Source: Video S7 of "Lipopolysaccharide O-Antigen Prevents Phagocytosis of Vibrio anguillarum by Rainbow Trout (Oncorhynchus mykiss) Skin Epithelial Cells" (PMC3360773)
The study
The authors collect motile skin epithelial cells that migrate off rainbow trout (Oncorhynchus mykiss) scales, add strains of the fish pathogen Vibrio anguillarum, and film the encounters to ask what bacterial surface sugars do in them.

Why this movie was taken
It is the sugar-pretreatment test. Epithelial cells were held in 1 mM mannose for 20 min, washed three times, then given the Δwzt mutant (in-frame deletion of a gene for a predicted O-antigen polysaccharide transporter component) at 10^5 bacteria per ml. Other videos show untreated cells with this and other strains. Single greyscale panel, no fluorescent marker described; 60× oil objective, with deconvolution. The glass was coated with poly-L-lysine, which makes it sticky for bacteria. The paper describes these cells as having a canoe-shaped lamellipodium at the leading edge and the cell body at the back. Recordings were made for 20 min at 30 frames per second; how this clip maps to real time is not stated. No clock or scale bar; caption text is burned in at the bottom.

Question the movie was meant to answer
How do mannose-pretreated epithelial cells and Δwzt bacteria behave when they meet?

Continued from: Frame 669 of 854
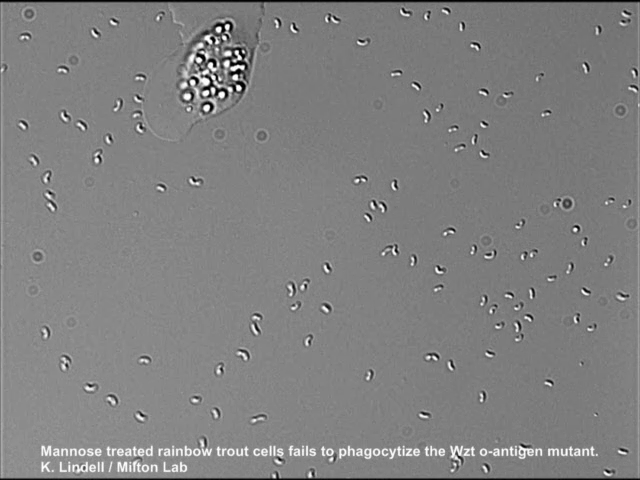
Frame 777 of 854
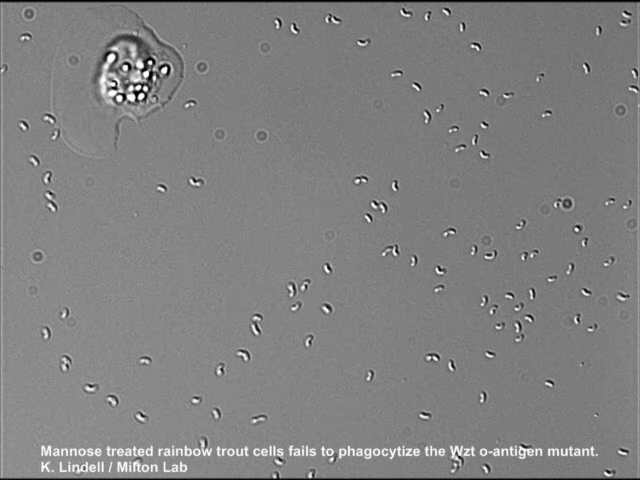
The keratocyte has repolarised and turned: the sheet that grew from its former rear flank is now the front, and the cell crawls its way. Meanwhile the first fan loses ground and draws back into view beyond a notched margin, so actin assembly has probably been concentrated in the newer sheet. The body pulls in from its stretched shape, rounds up and follows. Behind it the lower wing folds briefly, then retracts into arched, pointed remnants, probably where adhesions release last.

The new crescent-shaped front tests capture again, and several rods seem to hop ahead of it. One leaves the edge early as a rod settles beside another a short way in front. Later a rod at the edge, and then one of a pair at the lamellipodial tip, disappear just as two rods appear on the glass ahead of the membrane, which then catches up with both. Their paths were not captured, but release followed by resettling is the simplest reading; others vanish without being seen again. No cup or internal rod shows.

A rod also appears behind the cell, already clear of the rear margin and on glass that was bare just before. It most likely settled from the medium, as another does far away, though escape from beneath the cell is not excluded.

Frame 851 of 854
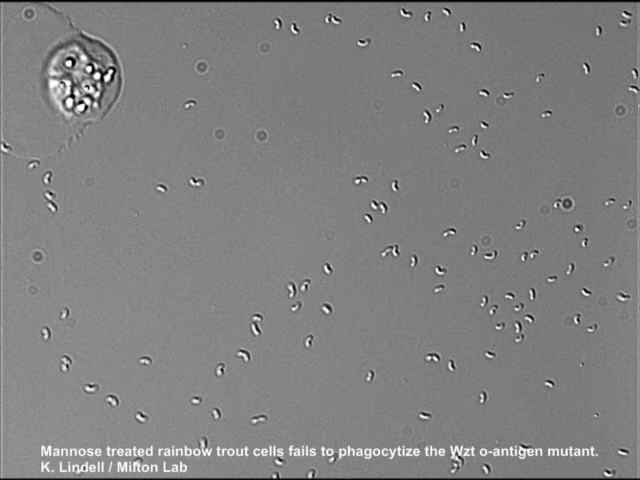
The keratocyte keeps its new front and moves out of the field, having taken in no bacterium that could be seen. Protrusion and retraction are again coordinated: the crescent-shaped lamellipodium advances, the body rounds up and follows, and the lower wing's pointed remnant shrinks to a toothed margin, probably as its last adhesions release.

The final contacts give the clearest case of pushing. Of the two rods at the edge, one vanishes early. The other moves forward with the membrane until it meets a rod fixed on the glass; one of these is then lost, and the survivor rides the edge to the field boundary. Weak binding is possible, but it stays outside and no cup forms. Another rod holds its place and only pivots at the lamellipodial tip, while rods further along the front vanish.

Overall, this mannose-treated cell crawls, repolarises and touches many Δwzt rods without visible uptake, supporting the caption. Attributing that to a blocked receptor needs the untreated comparison, and contacts beyond the field were not seen.

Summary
A fish keratocyte crawls, generally, by assembling actin at its front while adhesions and myosin draw up the rear. This one begins polarised and sweeps across glass-bound Δwzt rods at a steady pace (frames 1–205), with front, body and rear advancing together. Rods mostly stay put until the membrane arrives, then disappear, pivot or move with the edge, without visible cups. From about frame 147, bulges burst from the body and alternate between flanks, crawling slows by about half after 205, and blebbing spreads as the lamellipodium narrows (241–271). Further blebs follow until about 345. The original front has collapsed by frame 379, and thin sheets spread in several directions, probably through renewed local actin assembly, while the body makes almost no net progress (271–487). They compete until one leads near 561, but another grows from the former rear by 669 and becomes the front by 777. The cell has turned around and is leaving the field by 851. The conversion of frames to real time is unknown.

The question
The movie answers partly. This mannose-pretreated cell crawls and touches many Δwzt rods, yet none is visibly engulfed or followed inward. Frames 31, 63, 127 and 187 show rods lost after contact; 785–851 show one displaced with the edge. Several losses coincide with a rod reappearing on glass ahead (205–209, 313–315, 765–771), which favours release. A rod touched at 187 is left on the glass by 205 and dislodged only when a sheet returns at 315; two joined rods at the old trailing corner stay outside to the end. In the authors' clip of an untreated cell with the same mutant (Video S3), rods instead pass the lamellipodial edge, stay visible over or under the sheet, gather along the front of the body and travel with it. Their wild-type clip (Video S1) looks more like this one: rods ride or leave the edge, and one passes beneath the cell and remains on the glass. This supports the caption's failure of phagocytosis. However, each clip followed here centres on one cell, most lost rods were not tracked, and the vesicle-filled body or blebs could hide a bacterium. The clips cannot show that mannose blocked a receptor. Contacts beyond the field were also missed.

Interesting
1. The cell leaves a nearly bare track, which gains only a few rods through frame 851. The edge may strip weakly held bacteria, as the apparent hops ahead of it suggest, and the cell may mask the poly-L-lysine. Clearance is clear; its mechanism is uncertain. Labelled bacteria tracked in three dimensions would distinguish release from hidden uptake, and fresh bacteria would test whether the track still binds them.

2. Bulges alternate between flanks before and during the loss of polarity (147–345). Contraction and pressure may overcome adhesion. The sequence is clear; cause is a guess, and mannose, bacteria or imaging stress could contribute. Imaging actin and myosin, with mild myosin inhibition and bacteria-free, mannose-treated and untreated controls, would test this.

3. Contact has unequal outcomes: some rods vanish, some hop ahead or are pushed, and two stay anchored. Variable attachment to the glass could explain this, as could weak membrane binding; I favour the former with moderate confidence. Comparing bare glass with poly-L-lysine, and measuring detachment under flow, would separate them.

